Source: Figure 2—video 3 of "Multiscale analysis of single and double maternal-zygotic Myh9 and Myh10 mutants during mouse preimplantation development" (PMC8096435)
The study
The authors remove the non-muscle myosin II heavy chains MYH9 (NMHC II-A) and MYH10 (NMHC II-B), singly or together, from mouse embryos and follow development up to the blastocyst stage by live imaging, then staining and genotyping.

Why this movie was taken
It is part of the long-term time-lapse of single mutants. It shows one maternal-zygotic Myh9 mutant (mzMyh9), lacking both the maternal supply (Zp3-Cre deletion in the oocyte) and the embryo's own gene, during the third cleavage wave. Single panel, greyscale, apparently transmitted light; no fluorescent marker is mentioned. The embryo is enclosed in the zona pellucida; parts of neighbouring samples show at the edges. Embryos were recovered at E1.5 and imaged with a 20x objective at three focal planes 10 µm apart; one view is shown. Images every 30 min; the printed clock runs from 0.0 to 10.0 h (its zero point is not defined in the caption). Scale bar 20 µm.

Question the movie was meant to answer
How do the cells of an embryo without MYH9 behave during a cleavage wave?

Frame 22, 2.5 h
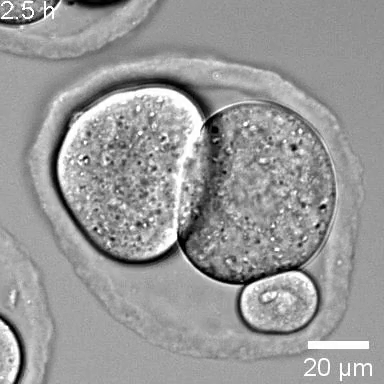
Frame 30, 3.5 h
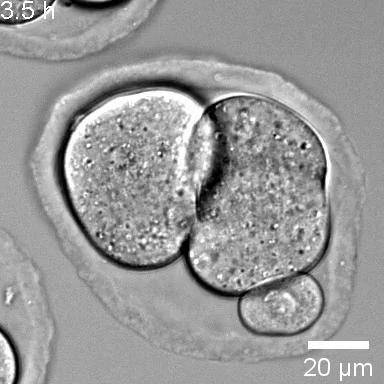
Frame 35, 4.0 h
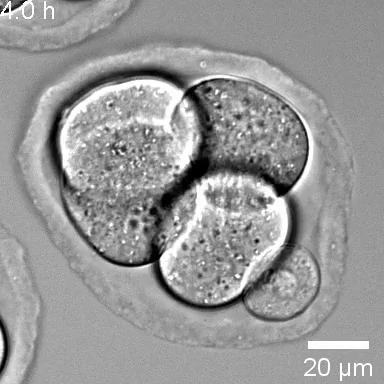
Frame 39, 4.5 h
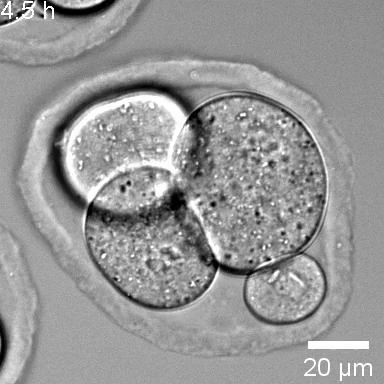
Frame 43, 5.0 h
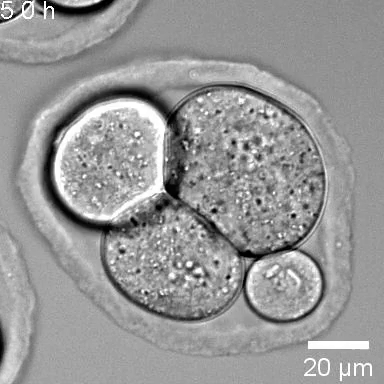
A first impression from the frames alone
A deep furrow forms and then reopens within about one hour in a cell without MYH9. Seen: this cell has a notch at 3.5 h, looks like two rounded daughters at 4.0 h, and is one smooth cell of near-parental size at 4.5 h. Inference: force to ingress is available, probably from MYH10, but the ring or bridge is not held. This points to a role for MYH9 in stabilising or finishing cytokinesis more than in starting it. Overlap of the two ends at 4.0 h may exaggerate how deep the furrow was.

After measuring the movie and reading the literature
Half-divided MYH9-less embryo cell merges back
In a mouse embryo lacking the motor protein MYH9, one of two dividing cells pinches almost into two and within about an hour becomes a single large cell again, which is the failed division the authors published this movie to show.

The reader's mechanism, that MYH9 holds or finishes the furrow more than it starts it, cannot be tested here: images are 30 min apart, myosin and the midbody are unlabelled, and there is one event. The observation itself is real, in 1 of 2 dividing cells of one embryo.

The right-hand cell shows notches on both sides at 3.5 h, two lobes at 4.0 h and one smooth outline at 4.5 h, in three consecutive exposures. Its traced area is 2398 um2 before division, 2250 um2 for both lobes, and 2228 then 2202 um2 afterwards, 92-93% of the start. The sister cell is a built-in control: it yields cells of 1149 and 1492 um2 that stay apart. No extra outline appears through 10 h, so a hidden daughter is unlikely. Against a tidy account, spherical-equivalent volumes do not balance (88 pL before, 57 pL for the two lobes, 78-79 pL after), because cells overlap and flatten; how far the furrow closed is unknown, and two nuclei are not shown.

Similar reversals occur in two double-mutant embryos, one after a deep furrow and one after a dent. A third candidate was withdrawn on closer view. I saw none in one wild-type, one other mzMyh9 and one mzMyh10 embryo, or in four control or fused embryos. Thus 1 of 2 mzMyh9 embryos shows it.

The best explanation is regression of an under-powered or unsealed furrow, with loss of MYH9 a likely but inferred contributor. MYH10 as the source of force is untested; an embryo without either maternal protein still makes a deep furrow, though paternal copies may act there. This embryo has only two cells in a movie labelled third wave, so earlier failure may have left oversized or polyploid cells. Such imbalance can itself block cytokinesis, but 4 of 4 enlarged fused blastomeres in this paper's own movie divided, which weakens that rival.

The result is not new. The legend reads 'Failed cleavage in mzMyh9 embryos', and the Results report 'reverting cleavages in maternal Myh9 mutants' from this file, linked to 25.2 against 58.1 cells in blastocysts (Figure 3B). MYH10 compensation is already in the Discussion, and reverse cleavage is known in human embryos. Figures 2, 2-S1, 2-S2, 3, 5 and 8 plot no furrow measurement. Only timing and area for one cell are added, so interest is low.

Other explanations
(1) Second daughter hidden behind the large cell: against, parental area and no extra outline for 5.5 h; partly for, only one of three planes is published and spherical-equivalent volume is about 11% lower; about 0.03. (2) Completed division then re-fusion of separate daughters, as in human reverse cleavage: cannot be separated from an unclosed bridge at 30 min; about 0.1. (3) Oversize or raised ploidy from an earlier failed cleavage: the movie is labelled third wave but starts with two large cells plus a small body, so possible (inference); size/ploidy imbalance alone causes failure in mouse blastomeres. Against: in Figure 2-video 4 all 4 of 4 enlarged fused blastomeres divided and no daughters were seen to merge in the next several hours. As a contributor about 0.15. (4) Culture, light or spontaneous failure: not excluded for one cell; none seen in 1 WT and 1 control embryo; about 0.1. (5) Focus shift or mixed frames: outlines and sibling are continuous; about 0.02. Rivals 2-4 overlap with the main explanation, so these do not sum to one.

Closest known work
Nearest: PMC8096435 (opened), same movie, same event, same explanation. What is left as new is only timing and area for one cell. PMC12800424 (opened): mouse blastomeres with unbalanced DNA-to-cytoplasm ratio fail cytokinesis with incomplete furrows and binucleation; different cause. PMC9356443 (opened): reverse cleavage in human embryos, 25.9% of blastocysts as stated there; same visible behaviour, no myosin lesion. PMC5986709 (not opened, abstract): myosin IIa indispensable for B cell cytokinesis. Taneja 2020 and Yamamoto 2019: known here only through the source paper's citation.

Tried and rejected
Hidden daughter, tested by area against parent and sibling: rejected. Two nuclei after regression: not resolved here; two clusters are visible in Figure 8-video 1. Oversize alone as the cause: tested on fused blastomeres, 4 of 4 divided. Left embryo of Figure 5-video 1 as a second repeat: withdrawn on closer view, lineage unclear. My earlier ratio of 1.7-1.9 to sibling daughters held only at 5.5 h; at 4.5 h it is 1.5-1.9. Stabilising versus starting: no test possible. No open copy of Taneja 2020 or Yamamoto 2019 found.

